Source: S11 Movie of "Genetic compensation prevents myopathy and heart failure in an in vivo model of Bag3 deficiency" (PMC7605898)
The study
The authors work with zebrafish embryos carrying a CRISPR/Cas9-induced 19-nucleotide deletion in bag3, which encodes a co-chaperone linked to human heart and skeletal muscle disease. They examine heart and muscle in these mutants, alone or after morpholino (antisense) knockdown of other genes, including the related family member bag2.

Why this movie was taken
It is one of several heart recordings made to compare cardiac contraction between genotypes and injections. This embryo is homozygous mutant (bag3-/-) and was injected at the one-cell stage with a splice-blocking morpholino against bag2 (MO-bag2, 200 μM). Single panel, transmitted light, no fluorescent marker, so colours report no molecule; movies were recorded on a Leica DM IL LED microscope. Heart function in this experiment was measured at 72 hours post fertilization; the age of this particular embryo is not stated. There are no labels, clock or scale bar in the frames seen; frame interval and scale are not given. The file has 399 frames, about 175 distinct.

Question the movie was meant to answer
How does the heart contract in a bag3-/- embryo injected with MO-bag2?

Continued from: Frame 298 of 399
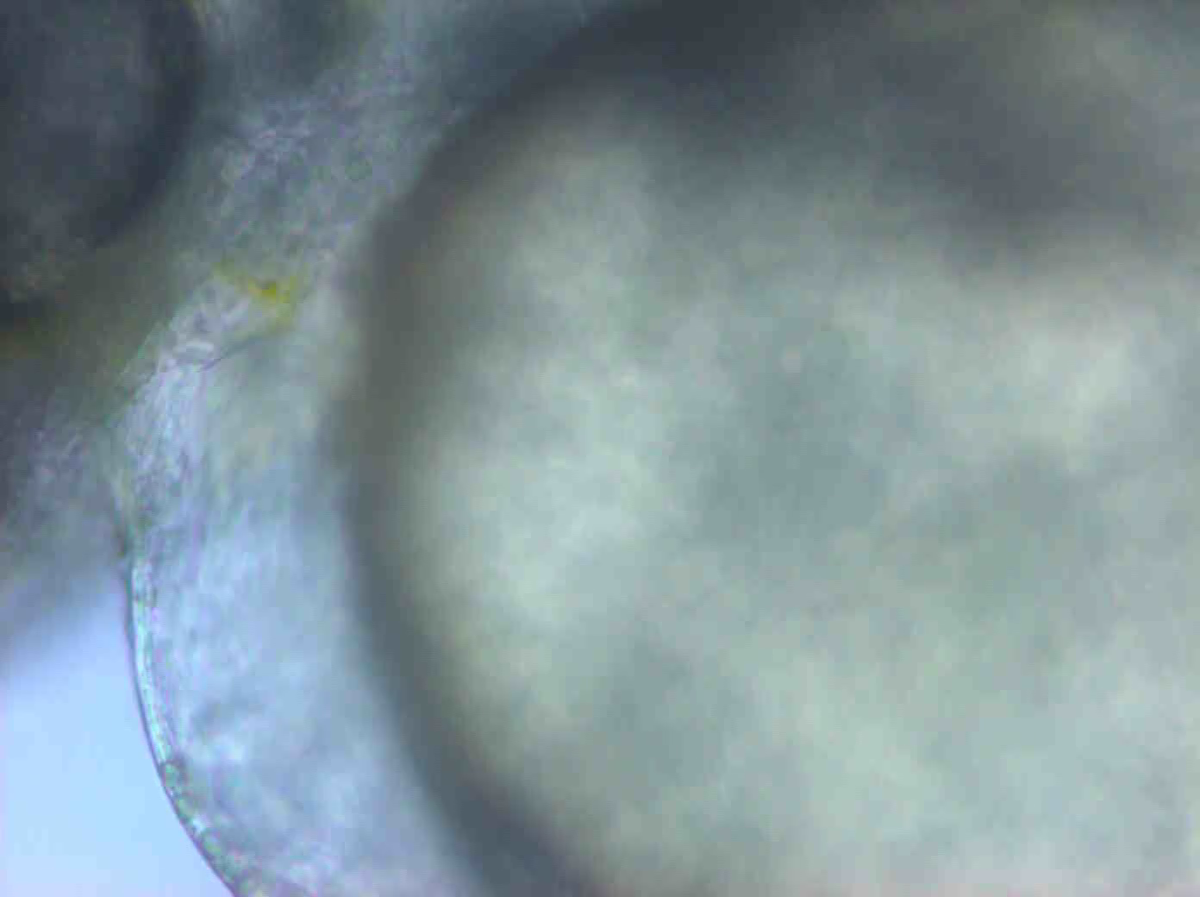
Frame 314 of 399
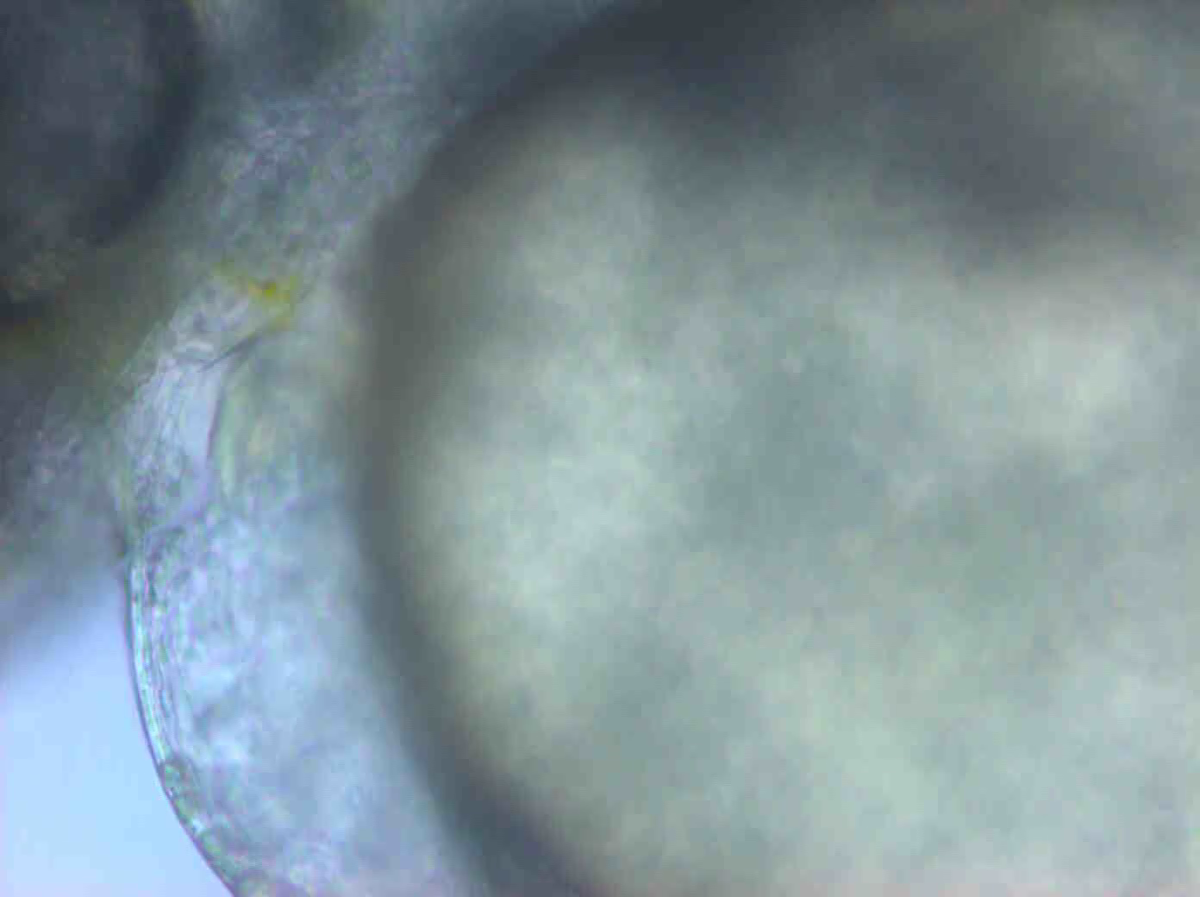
The heart returns to its crowded state for the fifth time, so its muscle still completes the cycle in this bag3 mutant with bag2 targeted. From frame 299 the inward-bent wall edge is sharp again, the clear pocket on the head side has reopened, layered contours line the ventral body wall, and the yolk margin has drawn back. This is one picture, repeated through frame 314.

Pocket and contours return together this time, whereas the fourth return was caught in two steps. The number of steps therefore depends on when the camera caught the beat.

The recording so far consists of 20 evenly spaced pictures, each held for about 16 file frames. They fall closely on a single repeating cycle of about 4.6 pictures, or 75 file frames, so the rhythm is regular and no beat is dropped or displaced. This assumes that the camera caught several pictures in each beat. The rate in beats per minute remains unknown because the frame interval is not given. The reopened pocket would fit the neighbouring chamber, probably the ventricle, contracting inward, although ejected blood is still not visible.

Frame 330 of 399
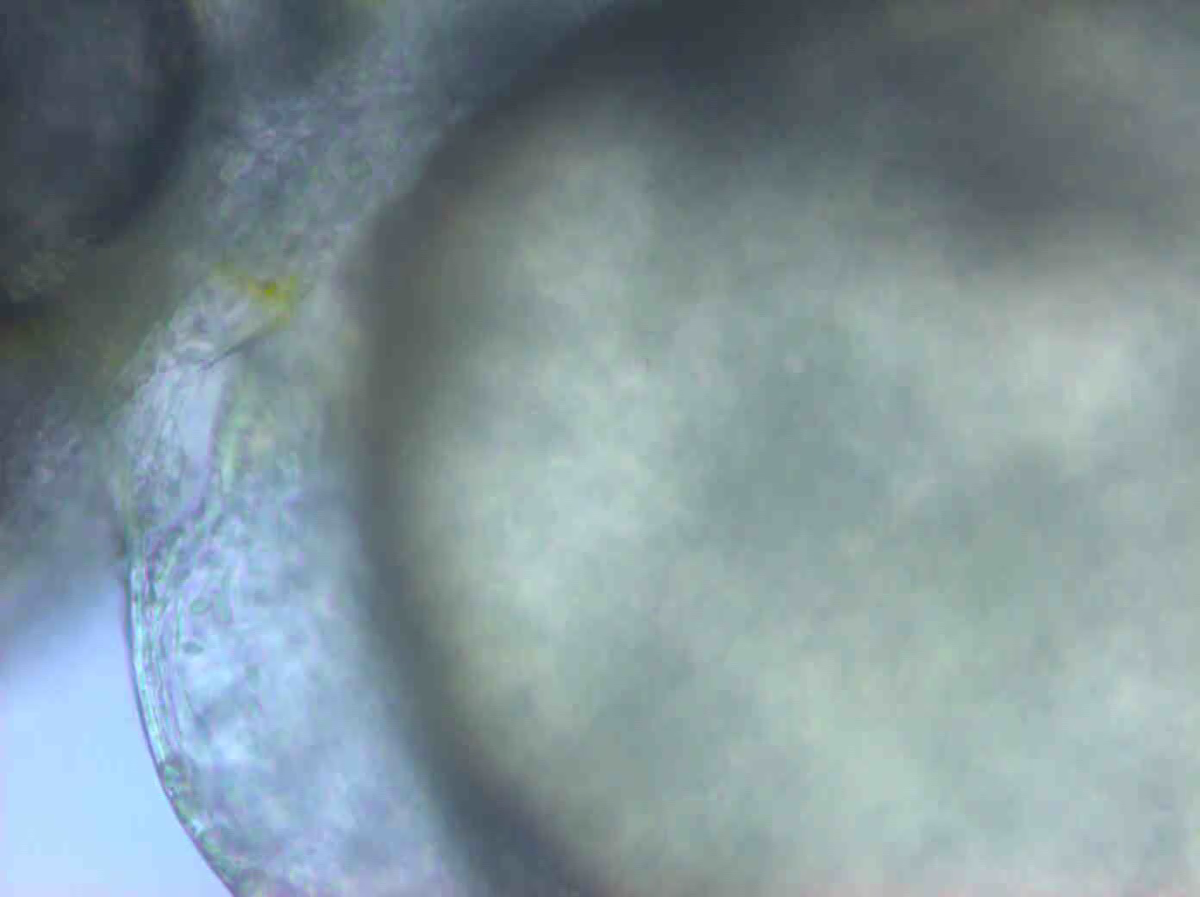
The heart moves on within its crowded state, and its wall seems to loosen from the sharply bent shape. From frame 315 the bend near the head has opened into a smooth slope that runs into parallel layers along the ventral body wall, and two small oval contours have come into focus beside them. The head-side pocket stays open and the yolk hardly moves. This is one picture, repeated through frame 330.

The bent shape also gave way to this slope in earlier crowded phases, so the order is reproducible even though the number of captured steps varies. That would fit a ventricular wall starting to relax after its tightest position, as calcium leaves the cytoplasm and sarcomeres lengthen, but direct evidence for that is lacking.

The ovals resemble early red blood cells in outline. Their number and shape at this stage differ from beat to beat: two dark bodies in the first cycle, one ring in the third, one dark body in the fourth, two narrow ovals now. Wall cells should recur unchanged, so a few loose cells in slowly moving blood are likelier. Ejection is still not visible.

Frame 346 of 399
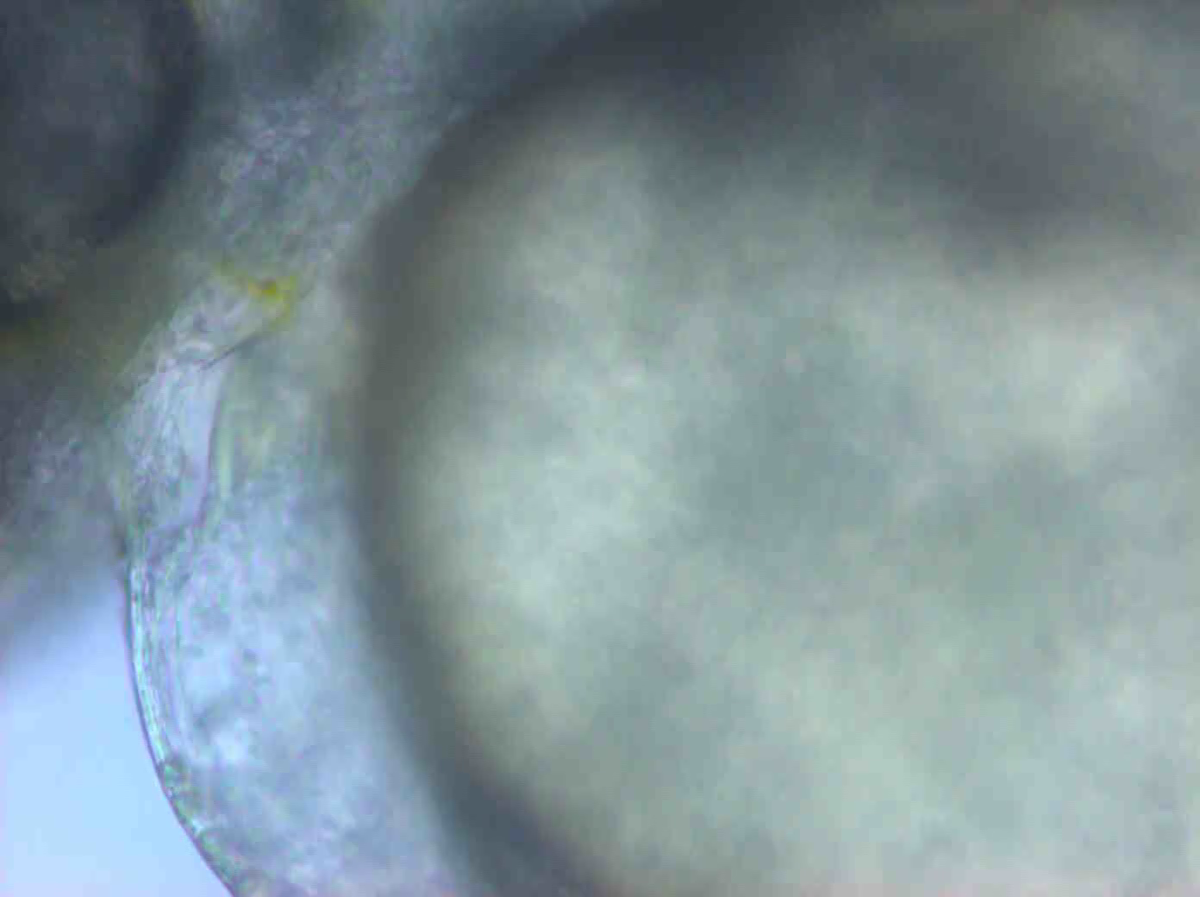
The heart begins its fifth departure from the crowded state, changing inside the chamber region before its outline moves much. From frame 331 the upper oval and the layering next to it have faded. The wall edge beside the head-side pocket stays sharp, the pocket stays open and the yolk margin barely shifts. This is one picture, repeated through frame 346.

The third departure also passed through this stage, so loss of texture again precedes any large yolk movement. The ventricle may be relaxing before much blood enters it: in embryonic zebrafish the ventricle fills first by its own relaxation and then by atrial contraction (PMC2773122). However, the open pocket gives no sign of expansion, so refilling cannot be said to have started.

The lower oval leaves a faint mark near its former place, and a small dark body lies farther from the ventral wall. With only one new picture, a cell carried away cannot be told from one that has left the focal plane.

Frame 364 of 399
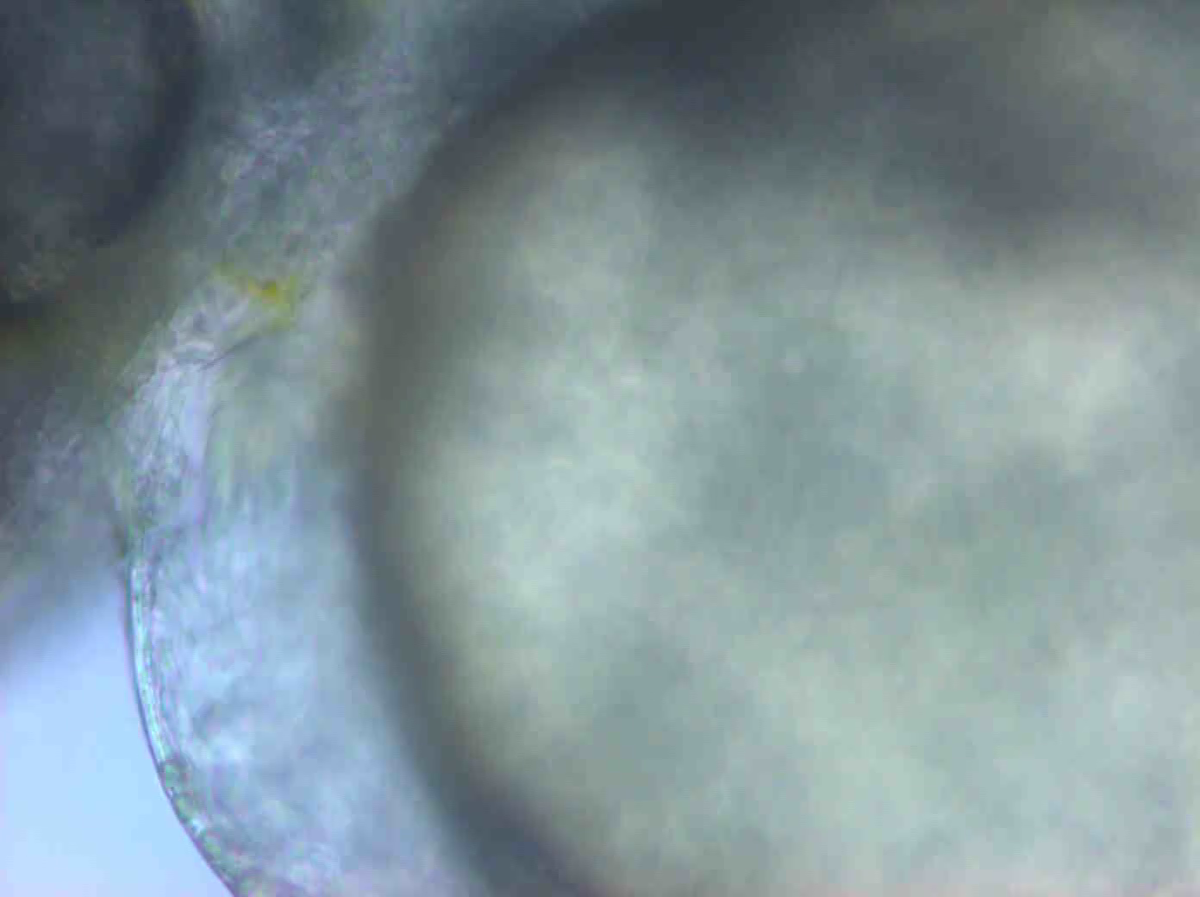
The heart completes its fifth passage into the smooth state and then starts to move back, so its muscle still drives a reversible cycle. From frame 347 the head-side pocket has closed, and the wall edge lies nearer the ventral body wall while the yolk bows toward the heart. This picture is repeated through frame 363. At frame 364 the pocket has partly reopened and the yolk has gone back fully along the lower part of the cavity and about halfway near the heart, but the crowded contours have not returned.

The closure fits a neighbouring chamber, probably the ventricle, expanding as it fills, and the reopening an early inward contraction. The tissue's fine streaks at frame 364 suggest the wall was moving during exposure.

The pocket was also partly open at frame 266, but there the yolk was bowed along its whole visible length. The two moments therefore differ: the yolk advances while the pocket is still open on the way in, and has largely withdrawn by the time the pocket reopens on the way out. That difference fits an atrium that empties before the ventricle is full. Ejection is still not visible.

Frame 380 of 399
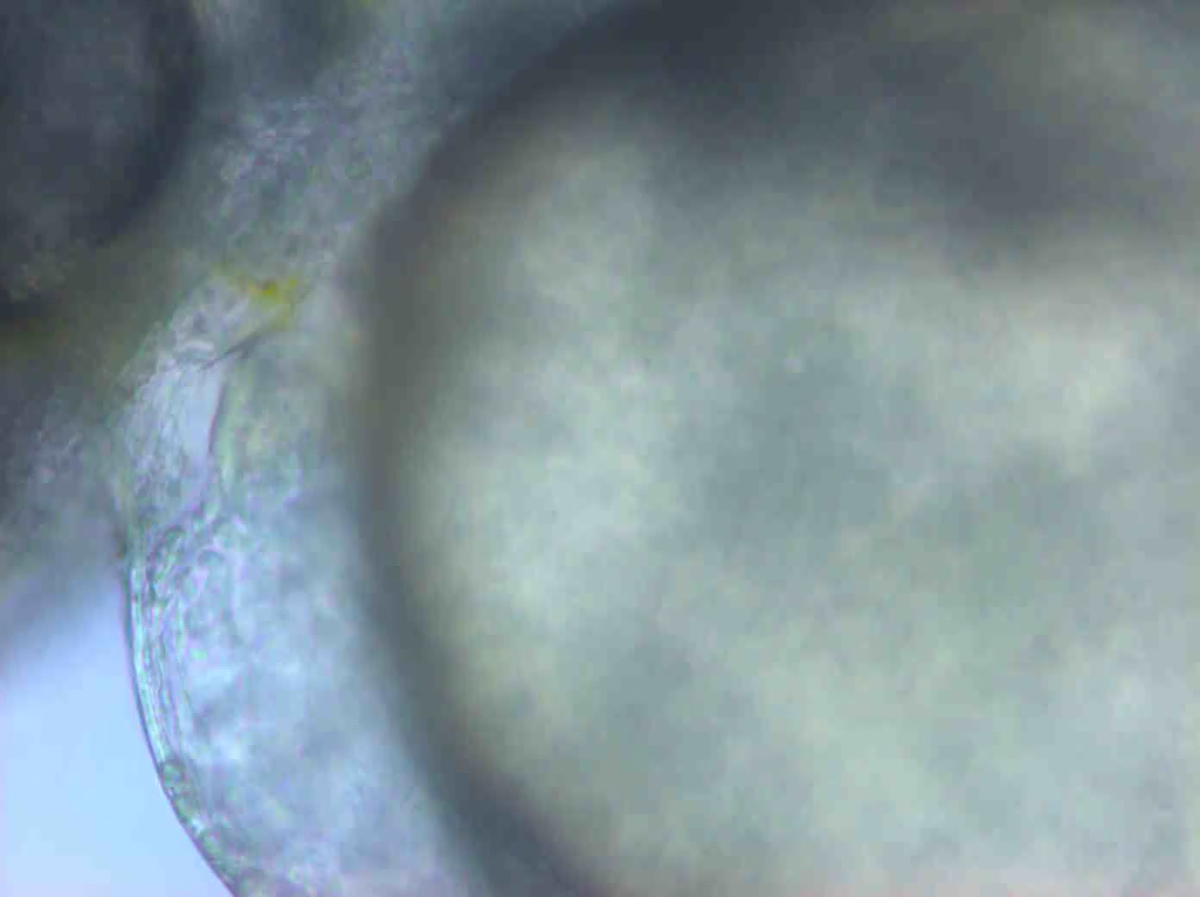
The heart completes its return to the crowded state, the sixth time it is seen there, so its muscle is still completing the cycle in this bag3 mutant with bag2 targeted. The streaked, partly open position is one picture repeated through frame 379. From frame 380 a sharp, inward-curved edge borders a wider head-side pocket, and rounded contours pack beside the ventral body wall.

The pocket had begun to reopen at frame 364, and it is wider now that the contours return. This supports my reading of that position as an early inward movement. It would fit a chamber, probably the ventricle, shortening further as its cardiomyocytes contract, with cells bunching in the wall. The yolk retreats only slightly now, so most of its displacement preceded the crowding. Rotation into focus could produce the same texture.

Returns to the crowded state have come four or five pictures apart, which is what a steady beat of about 4.6 pictures produces. The alternation comes from the coarse sampling and is not an irregular rhythm. No ejected blood is visible.

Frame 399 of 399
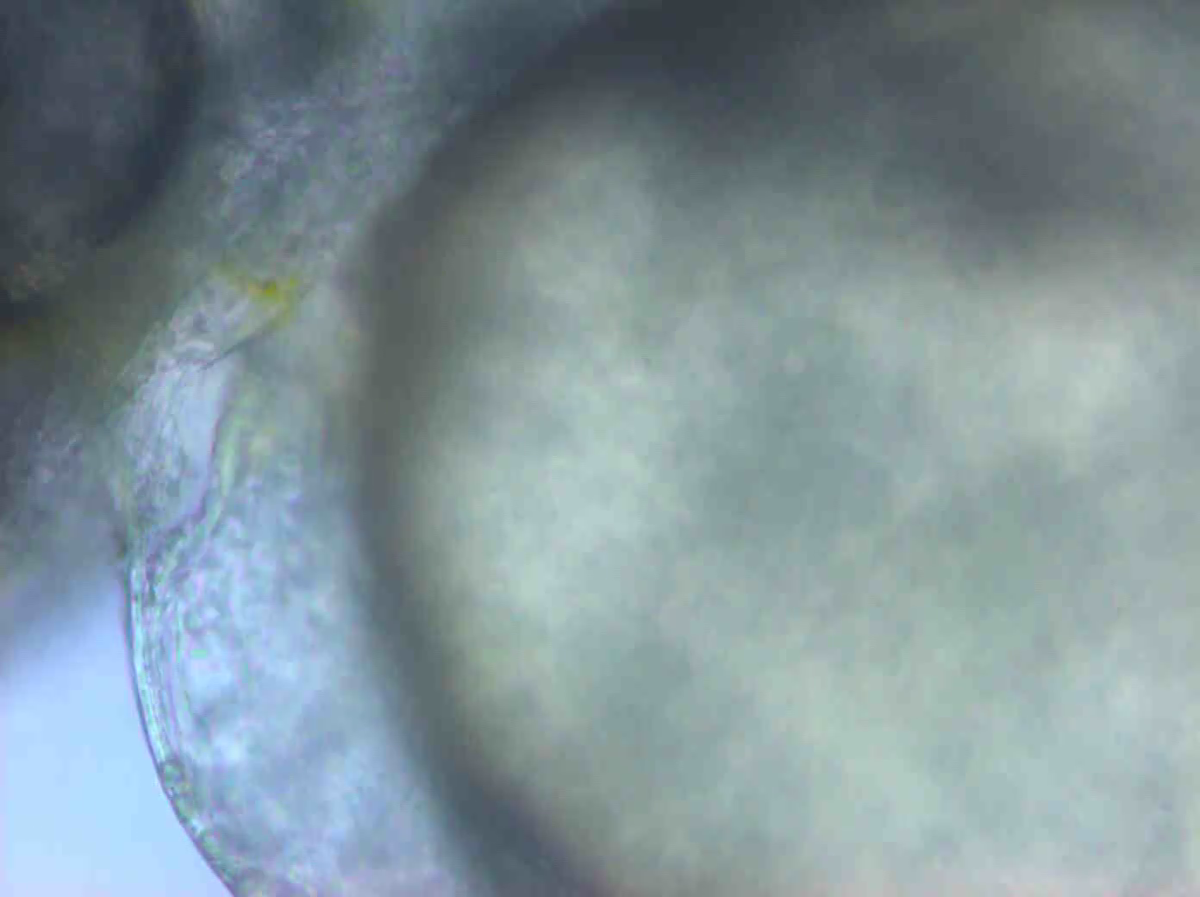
The heart begins to move away from its bent position as the recording ends, so its muscle is still cycling in this bag3 mutant with bag2 targeted. The sharp bend and packed contours are one picture, repeated through frame 395. From frame 396 the bend has opened into a smooth slope with two parallel edges, probably the outer and inner faces of the heart wall, and small rounded contours lie behind it. The head-side pocket stays open and the yolk shifts little, if at all.

Every crowded phase has shown this bend-then-slope order, so the wall follows a reproducible path. It would fit cardiomyocytes lengthening early in relaxation, but tilt through focus remains possible.

Overall, losing normal bag3 with bag2 targeted did not abolish contraction in this embryo or make the rhythm visibly irregular: all 26 pictures fit one cycle of about 4.6 pictures, or 5.6 beats in the recording, provided the camera caught several pictures in each beat. Whether rate, filling or ejection is impaired cannot be judged from this movie alone, because the frame interval, the chamber outlines and the blood flow are not available.

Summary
The embryonic heart is a two-chambered pump: the atrium fills and primes the ventricle, which ejects toward the gills. Each beat strains cardiomyocyte sarcomeres, and in other work BAG3 helps clear the proteins this damages (PMC10262806). In this embryo the heart kept beating to the end of the recording. The file holds only 26 different, evenly spaced pictures, each repeated for about 16 frames, so none of the holds is a pause. The pictures fit one regular cycle of about 4.6 pictures (75 file frames), or 5.6 beats. Six times the wall was bent and crowded (from frames 7, 72, 153, 234, 299 and 380) with the yolk withdrawn and the head-side pocket open, and each time the bend then opened into a slope. In between, texture faded first, the yolk bowed toward the heart, and the pocket closed (frames 56, 121, 202, 283, 347). The crowded state is probably ventricular contraction and early relaxation, and the smooth state the end of ventricular filling. This rests partly on another heart in the study; here the chambers are indistinct and the wall may tilt through focus.

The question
The movie answers it partly. The heart of this bag3-/- embryo injected with MO-bag2 contracts repeatedly, reversibly and regularly. Compare the smooth state at frame 216 with the bent wall and open pocket at frame 314, and the start of the next departure at frame 399. The rate in beats per minute is unknown. Two bag3-/- recordings described as having regular contractility (uninjected, and with MO-bag3) take about 45 file frames per beat, against 75 here. If all files share one playback rate, this heart beats more slowly, but that rate is not given, each is a single embryo, and sampling at under five pictures per beat cannot fully exclude a faster beat. Those two hearts also show dense masses or clusters of red cells passing between clear chambers, whereas here only a few oval cells are seen; focus and orientation may contribute. Ejection and contraction strength are not visible, and the movie itself does not show that bag2 was knocked down or that it covers for bag3.

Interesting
1. The yolk margin bows toward the heart in the smooth state (frame 216) and withdraws in the crowded state (frame 314). The excursion takes about a third of the beat, with a quick advance and a slower return. In the bag3-/- heart with MO-bag3 the yolk bows when the atrium has emptied and the ventricle is full, so atrial volume change is the likely cause here too. I am confident of the link and moderately so of the cause. High-speed imaging with labelled myocardium could relate yolk position to each chamber's volume.

2. The bend opens into a slope in every crowded phase, perhaps because neighbouring wall regions relax in sequence. The order is fairly certain if the beat is not undersampled; the cause is not, since tilt could mimic it. Calcium imaging alongside light-sheet recording of the wall could separate these, with controls showing whether it is specific to this embryo.

3. Small oval bodies appear behind the ventral wall in the crowded state, but their number and shape change from beat to beat (two at frame 24, one at 170 and 251, two at 315). That favours a few loose cells, probably blood cells in slow flow, over fixed wall cells; my confidence is moderate to low. Labelling red cells and endocardium, with imaging fast enough to follow flow, would decide.

